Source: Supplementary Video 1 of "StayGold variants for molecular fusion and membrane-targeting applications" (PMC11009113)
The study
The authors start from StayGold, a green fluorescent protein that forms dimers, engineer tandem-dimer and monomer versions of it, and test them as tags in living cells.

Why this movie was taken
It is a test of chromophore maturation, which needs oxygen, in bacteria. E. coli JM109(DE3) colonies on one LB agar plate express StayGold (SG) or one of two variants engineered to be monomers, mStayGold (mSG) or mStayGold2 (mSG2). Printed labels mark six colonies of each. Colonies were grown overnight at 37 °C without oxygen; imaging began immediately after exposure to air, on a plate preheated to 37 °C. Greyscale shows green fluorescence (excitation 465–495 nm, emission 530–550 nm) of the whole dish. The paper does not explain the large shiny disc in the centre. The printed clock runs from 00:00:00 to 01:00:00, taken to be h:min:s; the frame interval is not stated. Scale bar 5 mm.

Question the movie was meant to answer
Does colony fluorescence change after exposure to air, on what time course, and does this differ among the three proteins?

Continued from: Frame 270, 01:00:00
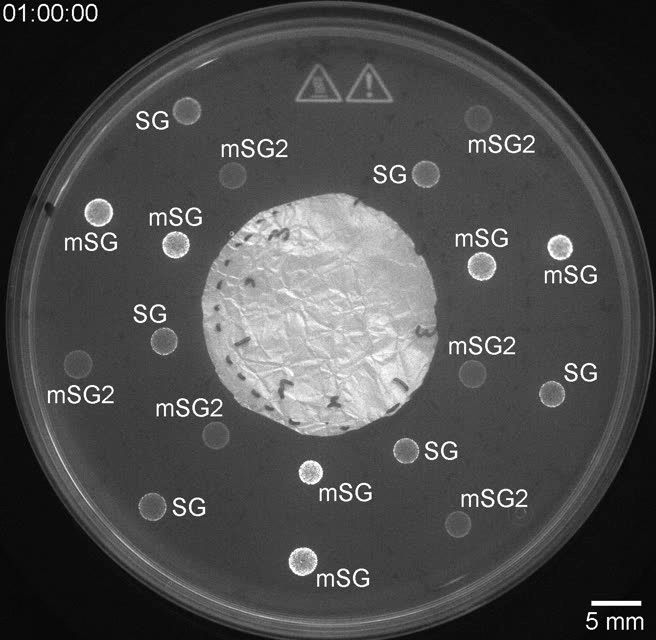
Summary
*E. coli* grown without oxygen can make and fold StayGold-type proteins, but their chromophores generally need oxygen to finish forming. Air should therefore start the stalled oxidation in all colonies almost together. At 00:00:00 every colony barely exceeded the agar. The mStayGold cells doubled their signal by 00:00:20 and rose in a burst with a half-time near 1.4 min, which fits oxidation of protein stored overnight. They then kept gaining slowly, by about a third more between 7:40 and the end of the hour. mStayGold2 cells showed a burst with similar timing but only about 7% of its size, followed by a very slow rise. StayGold cells had little or no burst. They crept up from the first minutes, accelerated, passed mStayGold2 at about 24 min and were still rising at 01:00:00, with beaded rims, at about two fifths of the mStayGold signal. No colony widened measurably, so growth does not explain the gains, and the light reflected from the plate stayed steady to within about 3%.

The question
Yes: fluorescence changes after exposure to air, and the course differs among the proteins. mStayGold is fast, then slow; mStayGold2 is equally prompt but very small, ending near a sixth of mStayGold; StayGold is slow and accelerating. All six scattered colonies of each protein agree, so the descriptive answer is clear. The maturation question is answered only partly. The mStayGold burst very probably reports rapid oxidation of stored barrels. The mStayGold2 time course suggests similarly quick oxidation of far fewer barrels. StayGold's acceleration does not fit one-step oxidation of a fixed pool, which should be fastest at first, so new synthesis or several slow steps probably contribute. The amount of folded protein in each strain is unknown, StayGold has no plateau from which to take a half-time, and mStayGold rim spots at the display limit hide part of its late gain. Relative levels also assume that the display scale is linear.

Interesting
1. mStayGold and later StayGold colonies develop bright, beaded rims, and StayGold's late gain is about twice as large at the edge as in the interior. Edge cells may hold or make more protein or get more oxygen; models of other *E. coli* colonies confine oxygen to a thin layer under the air (PMC12106844). Colony-edge optics may contribute. The pattern is clear, its cause uncertain. Sectioning colonies, with an oxygen sensor and an oxygen-independent protein label, would test this.

2. From about 8 min, mStayGold gains at a slow, fairly steady rate, and around 24–31 min StayGold gains about as much signal per minute. New protein made at similar rates in both strains could explain this, visible at once if it matures in minutes and only with a delay if it matures slowly. Deeper mStayGold cells receiving oxygen late is the alternative. I have moderate confidence in the rates and low confidence in the cause; blocking synthesis at air exposure would separate them.

3. The two monomers share the timing of the burst and the dimer shows little or none, yet mStayGold2 is by far the smaller of the two. Being a monomer is unlikely to be the cause in itself, because another single-substitution monomer matured no faster than StayGold (PMC11392804). Particular substitutions may alter oxidation, and others may alter folding or survival of dark protein. Immunoblots and oxygenation of purified dark protein would separate speed from amount.

